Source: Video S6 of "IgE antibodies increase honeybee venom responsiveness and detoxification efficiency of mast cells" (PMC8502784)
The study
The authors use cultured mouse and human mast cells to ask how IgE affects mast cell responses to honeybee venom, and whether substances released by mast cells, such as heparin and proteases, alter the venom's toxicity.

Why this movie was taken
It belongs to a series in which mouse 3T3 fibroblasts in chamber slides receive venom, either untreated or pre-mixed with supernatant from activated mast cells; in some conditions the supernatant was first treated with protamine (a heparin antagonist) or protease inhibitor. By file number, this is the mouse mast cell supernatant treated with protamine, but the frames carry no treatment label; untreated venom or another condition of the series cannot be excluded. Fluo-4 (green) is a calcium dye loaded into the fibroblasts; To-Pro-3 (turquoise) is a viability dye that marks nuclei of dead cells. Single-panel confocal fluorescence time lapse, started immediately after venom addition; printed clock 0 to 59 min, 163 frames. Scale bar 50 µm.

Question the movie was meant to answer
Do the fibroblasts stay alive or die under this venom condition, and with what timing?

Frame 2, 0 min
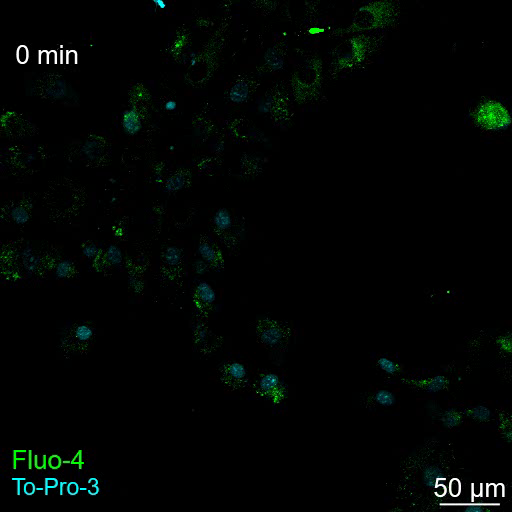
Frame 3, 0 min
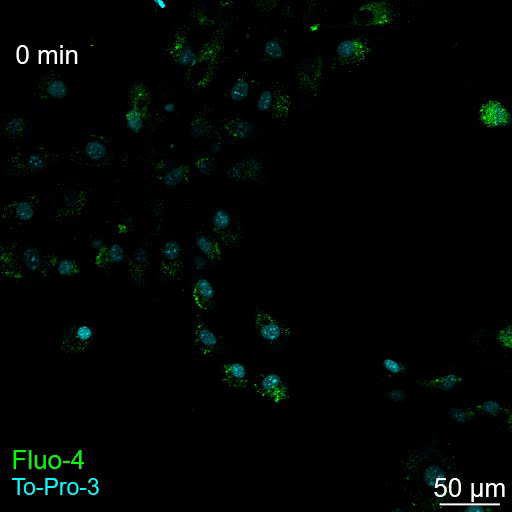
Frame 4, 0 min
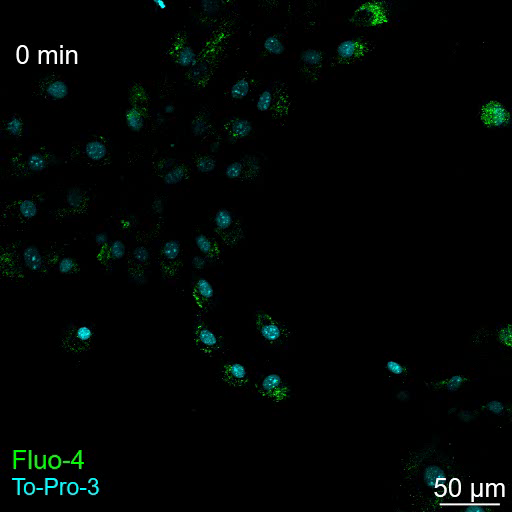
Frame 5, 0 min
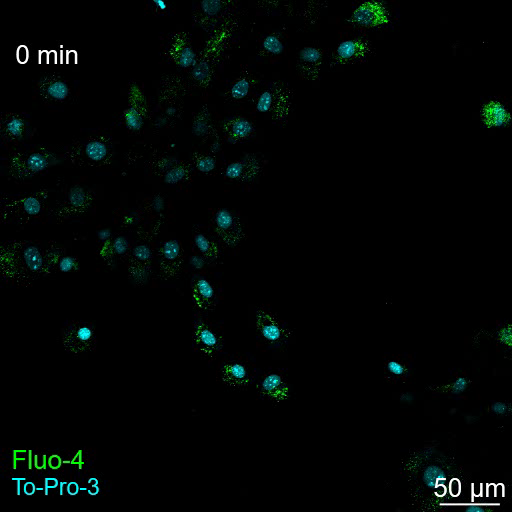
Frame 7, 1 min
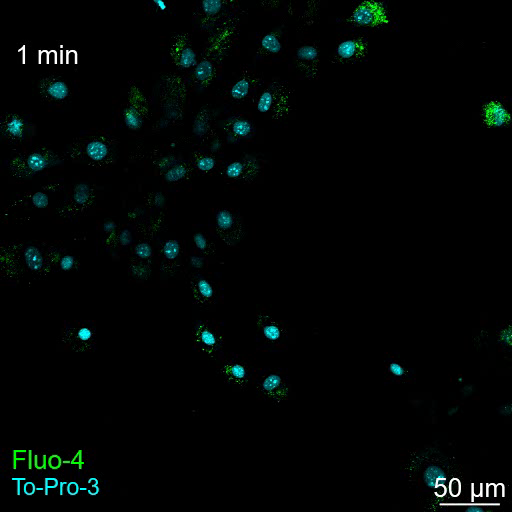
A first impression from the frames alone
The layer converges on the patch where the last intact cells sit, so survivors may be pulling their dead neighbours. Frames: permeabilised nuclei slide inward from opposite sides, mostly before about 8 min. The cells that stain latest (about 13-15, 33, 36, 40 and 54 min) nearly all emerge at or beside the place they move toward. Around 33 and 54 min, stained neighbours shift a few µm as the late cell fails. Established: calcium entry activates actomyosin, which needs ATP, and a freely permeable cell soon loses ATP. Inference: the motor may be sublethally injured cells still holding their membranes, which drag dead neighbours over themselves and so gain shielding. Passive recoil of a prestressed sheet would not need the focus of movement to match the location of survivors, although high density alone could explain both.

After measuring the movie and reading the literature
Dying cell sheet shrinks inward; survivor-pulling is unsupported
In one film of fibroblasts killed by bee venom, about half of the stained nuclei in the layer slid inward toward a crowded knot where the last cells died, but most of the sliding was over within about nine minutes, when all six of those last cells still looked intact, so there is no good evidence that they were pulling.

The decisive tests, blocking myosin or killing single survivors, do not exist for this material, and every statement about cause is inference.

What is seen: when bee venom permeabilises this layer, 18 of its 33 early-stained nuclei slide more than 5 µm, a few about 40 µm, while isolated nuclei stay still. The layer shrinks by about 13% in area (95% interval 7-21%), or 8% without its three biggest movers. A venom-protected field, sm7, shows no net contraction by a method that recovers a simulated one. All six late-staining nuclei appear in the crowded interior. That part of the first reader's account stands, for one field.

The match of focus and survivors is loose. Two of six late cells lie within 20 µm of the best-fit focus and four lie 36-50 µm away; random layer nuclei are as close (p=0.39). The focus itself depends on the fitting method. The shifts at 33 and 54 min are not confirmed once tracking jumps are removed.

The proposed motor is not supported. Speed fell from 0.66 to 0.22 µm/min between about 4 and 9 min with all six late cells intact, and to 0.014 µm/min with three still intact. In none of three movies were nuclei steered to survivors more than shuffled death times predict, although the main movie was near the line (p=0.083; sm8 0.55; sm10 0.135). Neighbours do not recoil outward when a survivor fails. These facts do not exclude survivors that contracted early and then stopped.

My preferred reading is retraction of anchored cells toward a thick clump, by elastic recoil or a brief contraction of each dying cell, with crowding or thickness delaying death there. Brightfield of this same field shows such a knot with strands running into it. Several results go against a simple version. The density peak of early nuclei before movement is 94 µm from the focus, direction fits the late cells better than the layer centroid, staining time tracks density in only one of three movies, and in sm10 dead nuclei move faster while more cells are intact. I put this reading at 65% and survivor-pulling at 10%.

The other two movies with death show only weak net contraction, so the claim is limited to this field. Contraction after pore attack is known from perfringolysin; what remains new is only its layer-scale form here. The paper plots death, shows this field in Fig 4D without comment on movement, and identifies it as Video S4, not the protamine movie.

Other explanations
1. Survivors drag dead neighbours (first reader), about 10%. For: rough co-location; cosine 0.70; main permutation p=0.083, close to suggestive; sm10 speed-survivor trend. Against: slowing while 6 of 6 are intact; displacement unrelated to distance from late cells (rho -0.13, p=0.47); no survivor-specific steering in 0 of 3 movies; no consistent outward recoil at 6 of 6 late events, 5 of 31 clean neighbour measurements moving out >0.5 µm and 10 of 31 in. Slowing alone is not decisive: survivors could stop contracting yet stay intact, or reach mechanical equilibrium.
2. Active contraction of each dying cell, 30% (inside best explanation). For: speed highest soon after own staining in main and sm8, less cleanly in sm10; small inward shifts at 3 of 6 late events; toxin-treated HeLa cells contract early. Against: nuclei go on sliding for minutes while permeable, which recoil explains as well.
3. Drift or tracking artefact for the slide, under 5%: references still, sm7 flat. Focal-plane effects may still make some dim deep nuclei look late; untestable without z.
4. Survivors gain shielding from neighbours dragged over them: untested; no height information.
5. Something else, including local geometry of strands and holes, about 20%.

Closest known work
Nearest opened: PMC6669444. Perfringolysin O pores make HeLa cells contract shortly after addition, with calcium- and myosin-dependent cell-autonomous remodelling. Same: fast contraction after pore attack. Differs: sublytic, other toxin, single-cell scale. What is left as new here is only layer-scale inward sliding of already permeable nuclei under bee venom, clear in 1 of 3 movies with death.
PMC9257086 (opened): uninfected cells squeeze out Listeria-infected neighbours over about 16-24 h, needing cell-cell adhesion. Same: healthier cells displace compromised ones. Differs: hours, active migration, winners surround losers.
PMC3724772 (abstract only): forceful contraction of a living fibroblast monolayer in cell-sheet making. PMC5596576 (abstract only): melittin causes lytic death.
PMC8502784 (source, opened).

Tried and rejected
Corrected from the first version: five or six late cells were not all intact at 12 min; at least four of six were (six to f27). The wording that crowding alone explains the focus was withdrawn, because the early density peak is 94 µm away. Nuclei are tracked only once stained, so motion before staining is unseen; fragments and debris were excluded by hand. sm7 control uses Fluo-4 patches and not nuclei: 4 of 36 patches exceed 5 µm by f27, and 12 of 36 and 18 of 35 at f51 and f95, as dye fades and mismatches or migration grow, but without net contraction (+0.022, -0.006). Pre-death patch shifts in sm8/sm10 (medians 1.2-2.6 µm) are near noise. In sm8 and sm10 the late centroid is 41 and 66 µm from the focus, the all-nuclei centroid 19 and 42 µm; sm8 has precipitate and both foci are poorly fixed. The permutation test is modest in power. sm9 and sm11-13 not opened.

